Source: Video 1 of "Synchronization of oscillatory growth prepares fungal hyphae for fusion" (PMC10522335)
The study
The authors film fluorescently tagged proteins in living hyphae, growing alone or close to another hypha, and use a mathematical model to ask how hyphae begin to communicate before they fuse.

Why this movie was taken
It belongs to the first part, on single hyphae without a potential fusion partner nearby. Green is SofT, a protein required for hyphal fusion and thought to help generate a signal between cells, tagged with GFP (called GFP-SofT in the caption, SofT-GFP in the text; the methods describe a C-terminal tag under the native promoter). The text cites this movie for growth on low-nutrient agar; no treatment is mentioned. Single-panel confocal live imaging, 63x objective. A title is printed above the picture at the start, and the picture is displayed smaller at the end. The printed clock runs from 00:00 to 15:05, most likely min:s; the frame interval is not stated. Scale bar 2 µm.

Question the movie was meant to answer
Where is SofT in a hypha growing alone, and does its distribution at the tip change over time?

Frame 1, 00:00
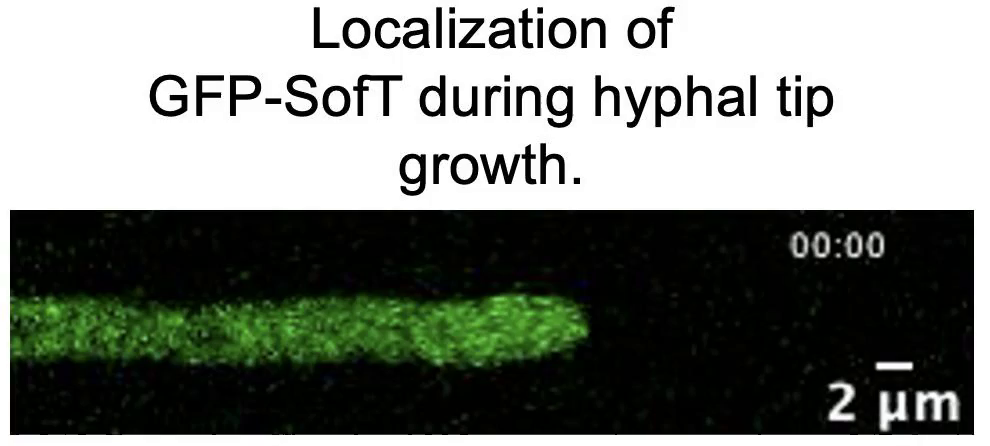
This is the leading end of one hypha of *Arthrobotrys flagrans*, a fungus that traps nematodes and whose hyphae also fuse with each other to form a network. A hypha grows only at its apex: motors carry secretory vesicles along the cytoskeleton to the tip, where exocytosis adds membrane and wall-building enzymes while turgor drives the soft apex forward. SofT is the counterpart of SO (Soft) in *Neurospora crassa*, a cytoplasmic scaffold protein. In *Neurospora*, SO and the MAP kinase MAK-2 alternate at the tips of partner cells as they grow toward each other, as if the cells took turns sending and receiving a signal. The experiment asks whether SofT already gathers at and leaves the tip when no partner is near, which would suggest that a lone hypha signals on its own.

At the start, SofT-GFP is spread through the cytoplasm of a hypha about 3.5 µm wide, somewhat more strongly in the last 8–9 µm, with no distinct cap or spot at the apex. Most SofT therefore looks like a soluble pool not docked at the tip membrane. The mild enrichment behind the apex could be real or could reflect cytoplasm with fewer organelles or better focus there; without a free-GFP reference these cannot be separated. One frame cannot yet show growth.

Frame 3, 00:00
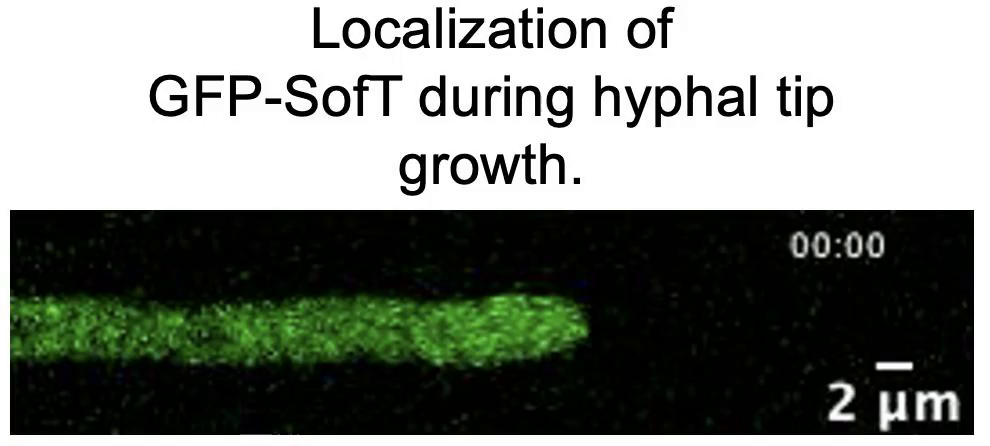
The hypha has not yet had time to do anything: the printed clock still reads 00:00, and even the fine grain of the SofT-GFP signal is the same, so this is almost certainly the same exposure held on screen rather than a second observation. The unchanged apex therefore does not mean that growth has paused, and the unchanged SofT does not mean that its distribution is stable. A soluble protein in living cytoplasm would be expected to diffuse across a hypha this narrow within seconds, and detector noise alone would alter the grain between two separate scans.

The starting state stands as described: SofT is mostly cytoplasmic, mildly enriched behind the apex, with no cap at the tip membrane. Whether SofT gathers at the tip of this lone hypha can only be judged once the clock advances.

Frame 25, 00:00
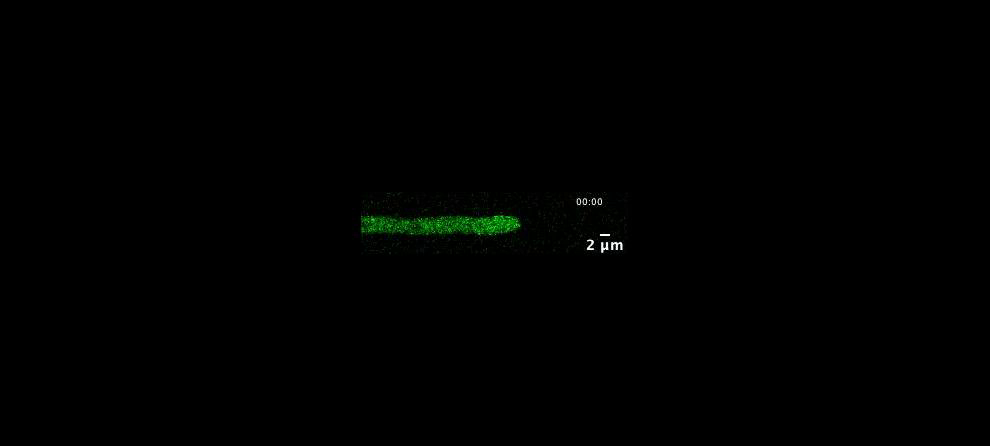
The hypha shows no new growth and SofT no redistribution: the clock still reads 00:00, and the same starting state is simply displayed smaller. Measured against the scale bar, the hypha is still about 3.5 µm wide with roughly 32 µm of its length in view, so neither the apparent shrinkage nor the sharper look of the signal is biological.

SofT-GFP still fills the cytoplasm, somewhat stronger in the last 9 µm or so, with no cap at the apical membrane. This is consistent with a mostly soluble pool, but it adds no independent evidence because no time has passed. Tip extension and any recruitment of SofT to the apex remain untested; once the clock advances, tip position must be judged against the scale bar at this new display size.

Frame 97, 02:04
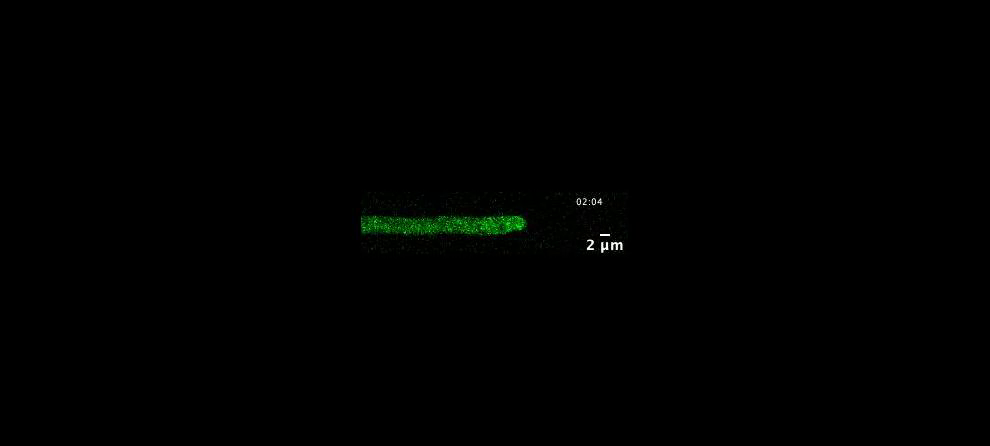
SofT gathers at the tip of this lone hypha within half a minute, then leaves again. By 00:31 SofT-GFP lines the edge of the last 3–4 µm around a dimmer core. By 00:41–00:52 the core has filled in and the tip as a whole holds about 40% more SofT-GFP than in the dispersed state. The excess weakens from 01:02 and has largely gone by 01:23.

Meanwhile the interior behind the tip does not brighten but dims by about 15%. That argues against a general change in illumination and fits cytoplasmic SofT binding at the apical membrane and coming off again, since new synthesis and breakdown would probably be too slow. A small focus shift at the tip could still mimic part of this, and one rise and fall does not establish an oscillation.

The hypha is growing: its apex advances about 1.2 µm in two minutes, roughly 0.6 µm/min, with no lasting pause. The new tip keeps its rounded shape and width, as expected if exocytosis stays focused at the apex, though vesicles are not labelled here.

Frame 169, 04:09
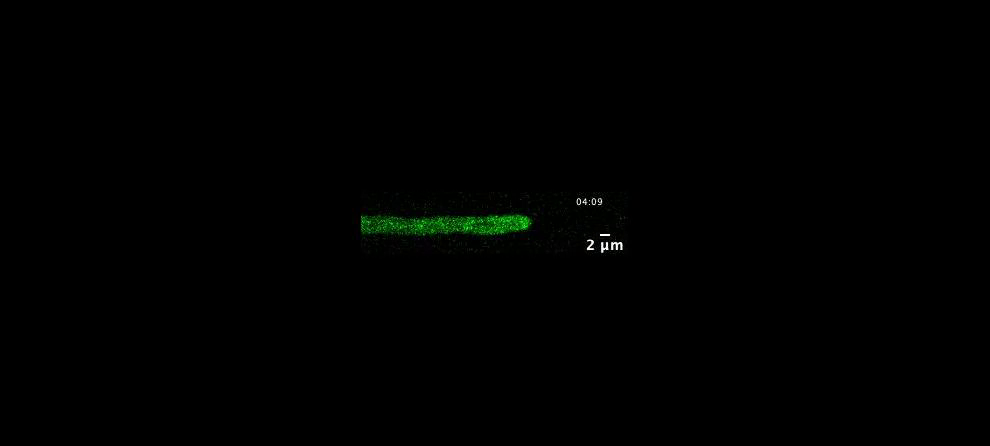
SofT gathers at the apex of this lone hypha a second time. SofT-GFP begins to line the edge of the tip at about 02:56, and at 03:07–03:17 it forms a thin crescent along the apical 3–4 µm, brighter than the cytoplasm just inside it and a little stronger on one flank. By 03:28 the core has filled in and the tip as a whole is at its brightest, again about 40% above the dispersed state; it weakens by 03:49 and the excess is largely gone at 04:09. The order is the same as in the first pulse: rim first, filled tip about 20 s later.

A rim brighter than the interior favours recruitment from the cytoplasmic pool to the apical membrane, and the interior behind the tip again dims by about 15%. Filling of the core as the rim fades fits SofT coming off the membrane and diffusing away within about 40 s. The two rims lie roughly 2.6 min apart, which suggests repeated pulses but does not yet show a regular rhythm. If SofT supports signal release, this tip may be signalling intermittently without a visible partner.

The hypha meanwhile extends about 1.1 µm (0.5 µm/min), with no obvious arrest, so growth does not require the SofT crescent to be present continuously.

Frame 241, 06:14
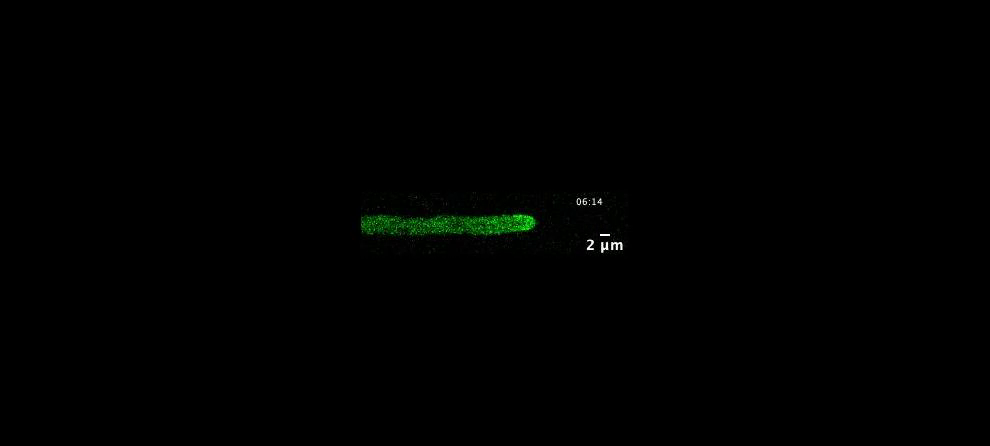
SofT returns to the apex of this lone hypha for a third time, and the spacing now looks rhythmic. The tip stays without a distinct crescent from 04:09 to 05:22. At 05:33 SofT-GFP abruptly lines the apical edge around a dim core, and at 05:43 this rim is still strong. The core then fills, the tip as a whole is brightest at 05:53–06:04, and by 06:14 the signal is weaker and more diffuse. The interior behind the tip dims by about 20% as the crescent forms, so recruitment from the soluble pool remains the best reading.

The rims at 00:31, 03:07 and about 05:40 are each roughly 2.6 min apart, which strengthens the case for an oscillation, although three peaks fix the period only loosely. Such timing would fit delayed negative feedback, in which SofT binding, or a signal it helps release, triggers its own removal followed by a recovery period; no regulator is visible here.

The hypha extends about another 1 µm (0.5 µm/min), advancing through both the SofT-poor and SofT-rich phases.

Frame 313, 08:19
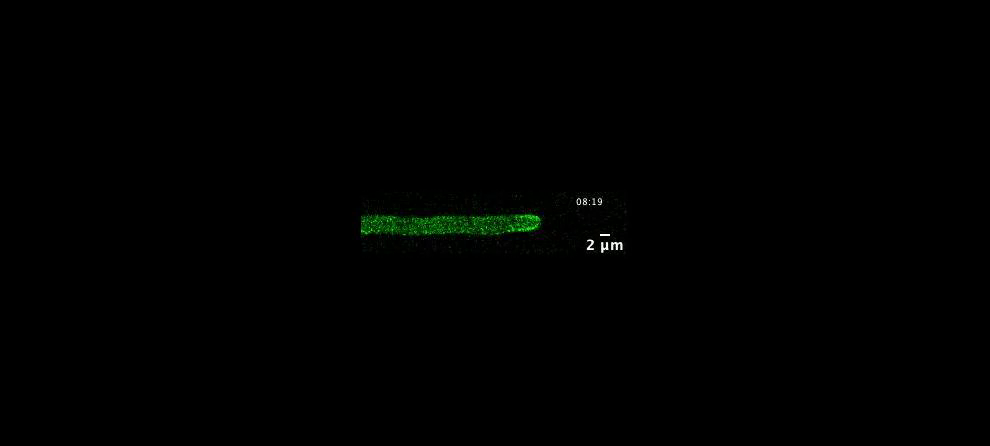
SofT leaves the apex and then returns for a fourth time, about when the earlier rhythm predicted. The remnant of the third crescent is nearly gone by 06:35, and the tip then stays without a distinct rim through 08:09. At 08:19 a clear crescent is present, about 2.6 min after the third rim, although a decline has not yet been seen to confirm that 08:19 is a maximum. Some 1.5 min without a crescent followed by assembly within one ten-second step fits a recovery period followed by cooperative recruitment, though cooperativity is a guess.

This crescent lines both flanks and reaches further back, about 5 µm on one side, around a dimmer core. The cell edge far behind the tip also sharpens while the interior there dims. That fits SofT moving from nearby cytoplasm to the membrane over more than the apex, but a slightly more central focal plane could sharpen the contrast.

The hypha extends about 1 µm more (0.5 µm/min), so SofT cycling still does not visibly interrupt growth.

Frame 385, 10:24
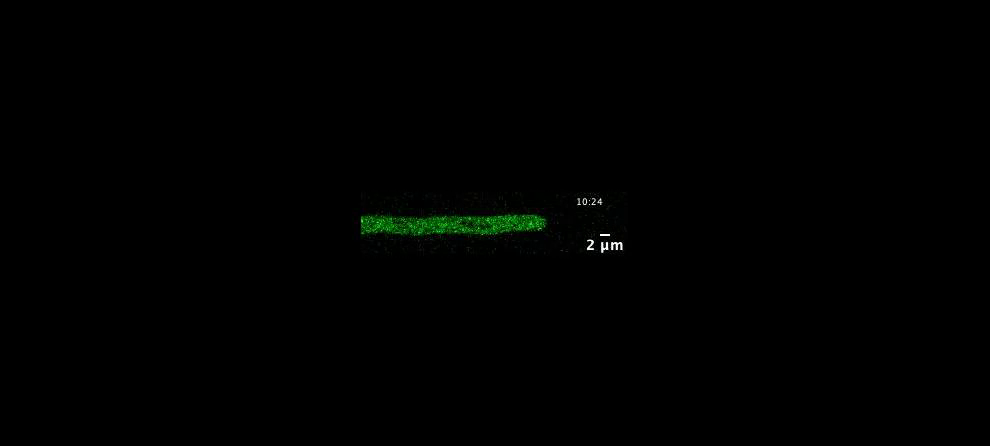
SofT completes its fourth cycle at the apex of this lone hypha. The crescent is strongest at about 08:30 and still strong at 08:40, lining both flanks and the very end of the cell around a dim core, roughly 2.7 min after the third. By 08:50–09:01 the rim has dispersed into the tip interior, by 09:22 it is largely gone, and no crescent re-forms through 10:24. As the rim fades the dim core fills in, which fits membrane-bound SofT returning to the cytoplasmic pool rather than being destroyed.

SofT also seems to gather along the sides far behind the tip in step with the apex: around 08:30 the edge there sharpens and the interior dims by about 25%, a stronger version of slight shifts in the second and third cycles. A focus change could do this, but in another hypha of the same study SofT lined the sides just as briefly while the chitin synthase ChsB, imaged with it, showed no matching rim. Binding along the sides is therefore more likely.

The SofT-poor phase has again lasted more than a minute, as delayed negative feedback would predict; a regular rhythm would bring the next crescent near 11:00. The hypha extends about 1 µm (0.5 µm/min), with or without the crescent.

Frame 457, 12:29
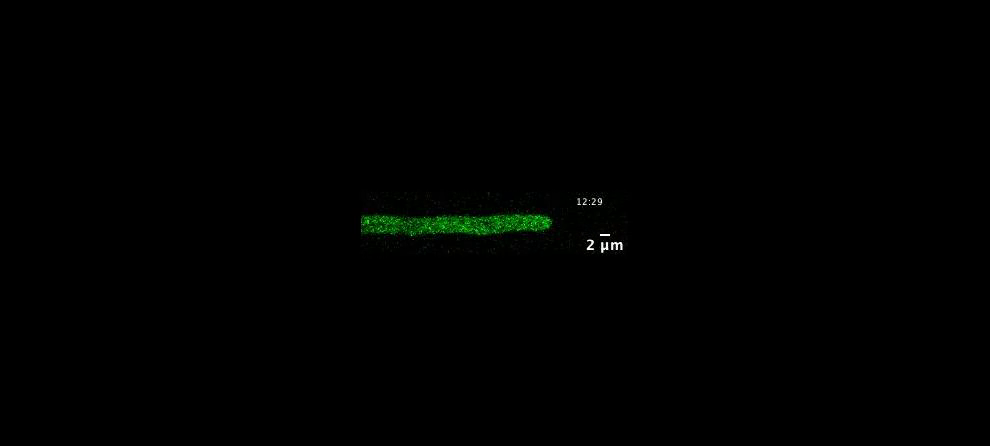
SofT gathers at the apex of this lone hypha for a fifth time, close to the time predicted near 11:00. A few brighter patches at the tip at 10:45 become a strong rim at 10:55–11:06, lining the end of the cell and both flanks for at least 5 µm around a dim core. At 11:16 the tip as a whole is brightest, by 11:27 its core has filled in, and by 12:08 no crescent remains. The five peaks average about 2.6 min apart, so a self-sustained oscillation is now the best reading. No partner is visible to pace it.

The edge far behind the tip is again sharper at the peak, and the interior there dims by about 30%, so much of the hypha in view takes part. Repetition in phase with the tip makes a chance focus change less likely than weaker SofT recruitment along the sides. The total excess at the apex is only about 20%, half that of the first pulses, even though the rim stands out more. SofT now seems to spread over a longer stretch of membrane instead of concentrating at the tip, though slow focus drift could contribute.

The hypha extends another 1.2 µm or so (about 0.6 µm/min), without visible arrest.

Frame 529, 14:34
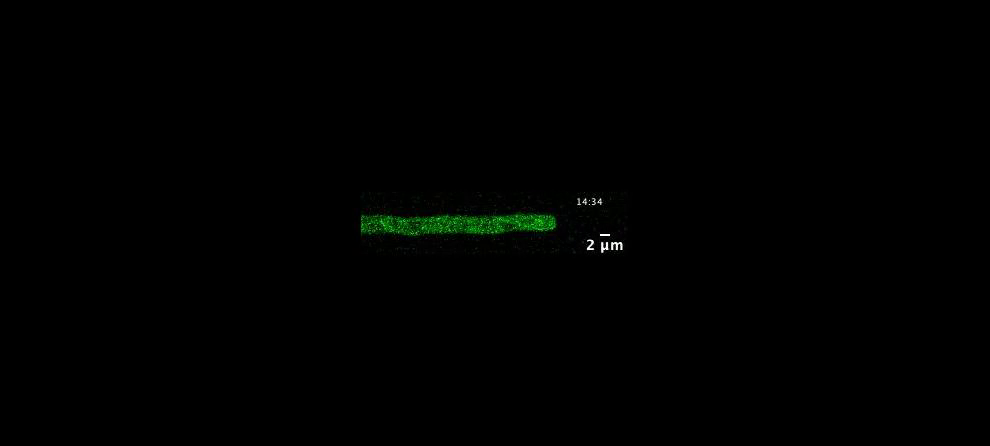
SofT gathers at the apex of this lone hypha for a sixth time, again on schedule. The tip has no distinct crescent from 12:29 to 13:11, a rim begins at 13:21, and at 13:31–13:42 SofT-GFP strongly lines the tip and both flanks. At 13:52 it is still strong, mostly along one flank and the end of the cell. By 14:13 it is diffuse, and by 14:34 no clear rim remains. Six peaks now average about 2.6 min apart, so the timing persists without a visible partner to pace it, as a self-sustained feedback loop would. The pulses are not all equal: the total excess at the tip is again about 20%, against about 40% in the first two.

The edge far behind the apex sharpens at 13:31–13:42 and the interior there dims by nearly 30%, the third strong case in a row. SofT binding along the sides, synchronous with the tip, is therefore more plausible than a chance focus shift, though a membrane marker in this hypha would be needed to decide.

The hypha extends about 1 µm (0.5 µm/min), as before, with no arrest tied to the crescent.

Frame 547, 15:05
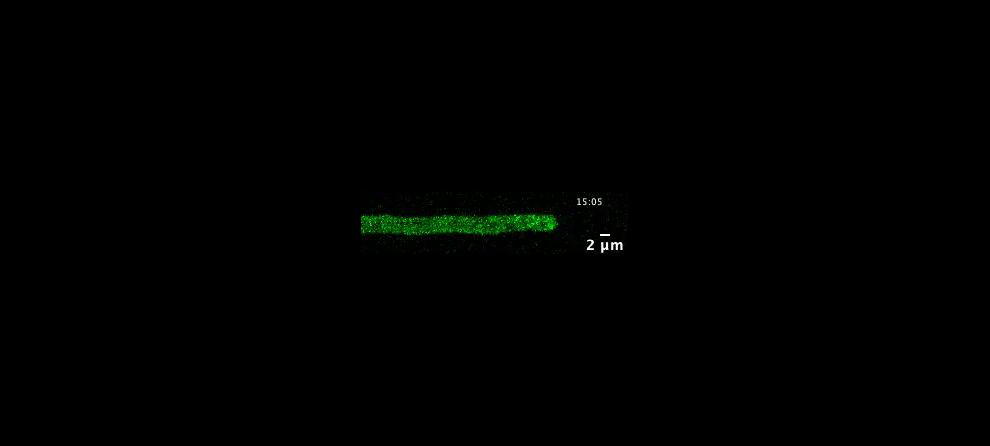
SofT remains mostly in its cytoplasmic phase at this lone tip. SofT-GFP stays without a distinct rim through 14:55, and at 15:05 only a small bright patch shows at the very end of the cell, without a rise in the tip as a whole. That is only about 80 s after the sixth peak, whereas the rhythm predicts the next one near 16:15, so this is more likely flicker than early recruitment, but the recording ends before it can be followed.

The hypha advances about 0.3 µm, consistent with its earlier rate. Overall, the movie shows SofT cycling at a growing tip, and less strongly along the sides, without a visible partner. A similar cell-autonomous rhythm is known in *Neurospora*, where EOP-1, a binding partner of SO, pulses at the tips of isolated germlings (PMC13075794). This fits intermittent signalling by a lone hypha, but shows neither signal release nor the feedback that times it.

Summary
This *A. flagrans* hypha grows only at its apex, presumably by delivery of secretory vesicles (not labelled here). It extended about 7.8 µm in 15 min, near 0.5 µm/min, with no visible arrest. Most SofT-GFP stayed in the cytoplasm, at first mildly enriched behind the tip. On top of that pool, SofT gathered at the apex and left again six times, with rims strongest near 00:31, 03:07, 05:40, 08:30, 11:00 and 13:40, about 2.6 min apart. Each pulse ran in the same order: a rim formed within 10–30 s around a dim core, the core filled in 10–20 s later, and the excess dispersed within roughly a minute. The tip then lacked a rim for about 1.5 min. Total SofT at the tip rose by about 40% in the first two pulses but only about 20% in the last three. The interior behind the tip dimmed by 15–30% in every pulse. Reversible binding of cytoplasmic SofT to the membrane fits best, probably timed by delayed negative feedback. If SofT helps generate a signal, as proposed, this tip may signal in pulses without a visible partner. The signal and the feedback were not observed.

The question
SofT in this lone hypha is mainly cytoplasmic, and its amount at the tip does change over time: it repeatedly forms and loses an apical crescent. The movie answers this clearly for one hypha. Among the frames shown again, 00:00 and 12:29 show the dispersed state and 06:14 a crescent just past its peak; 03:07, 08:19, 11:06 and 13:31, described in the notes, show stronger ones. The small bright patch at 15:05 is not counted as a peak. Regularity is supported by only six peaks. Membrane docking, any signalling role and generality are not established by this movie, and a partner outside the field cannot be excluded.

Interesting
1. Extension continues with or without the crescent, but whether its rate pulses is unresolved: apparent faster steps near the peaks could come from the brighter rim shifting the visible edge. Other work describes SofT cycling in phase with growth pulses in this fungus (PMC13075794). Moderately sure that there is no arrest; unsure about rate. Test: track tips with a label that does not cycle, in wild type and a *sofT* deletion, and image SofT with an exocytosis or calcium marker.

2. The crescent sometimes favours one flank (03:17, 13:52), but the favoured side changes between and within pulses. Recruitment may start off-centre and perhaps bias growth direction or sensing. Low confidence: the bias is close to the scatter between pulses, and a tilted focal plane could produce it. Test: take fast z-stacks with a membrane dye and compare the favoured flank with later turning.

3. The edge far behind the apex sharpens and the interior dims near the peaks, slightly in the second and third pulses and strongly in the last three (08:30, 11:06, 13:31). SofT probably binds along the sides in step with the tip. Moderate confidence: in another hypha of this study SofT lined the sides briefly while ChsB did not, which argues against focus. Test: image SofT with a constant membrane marker and cytosolic free fluorescent protein, and measure edge-to-interior ratios.

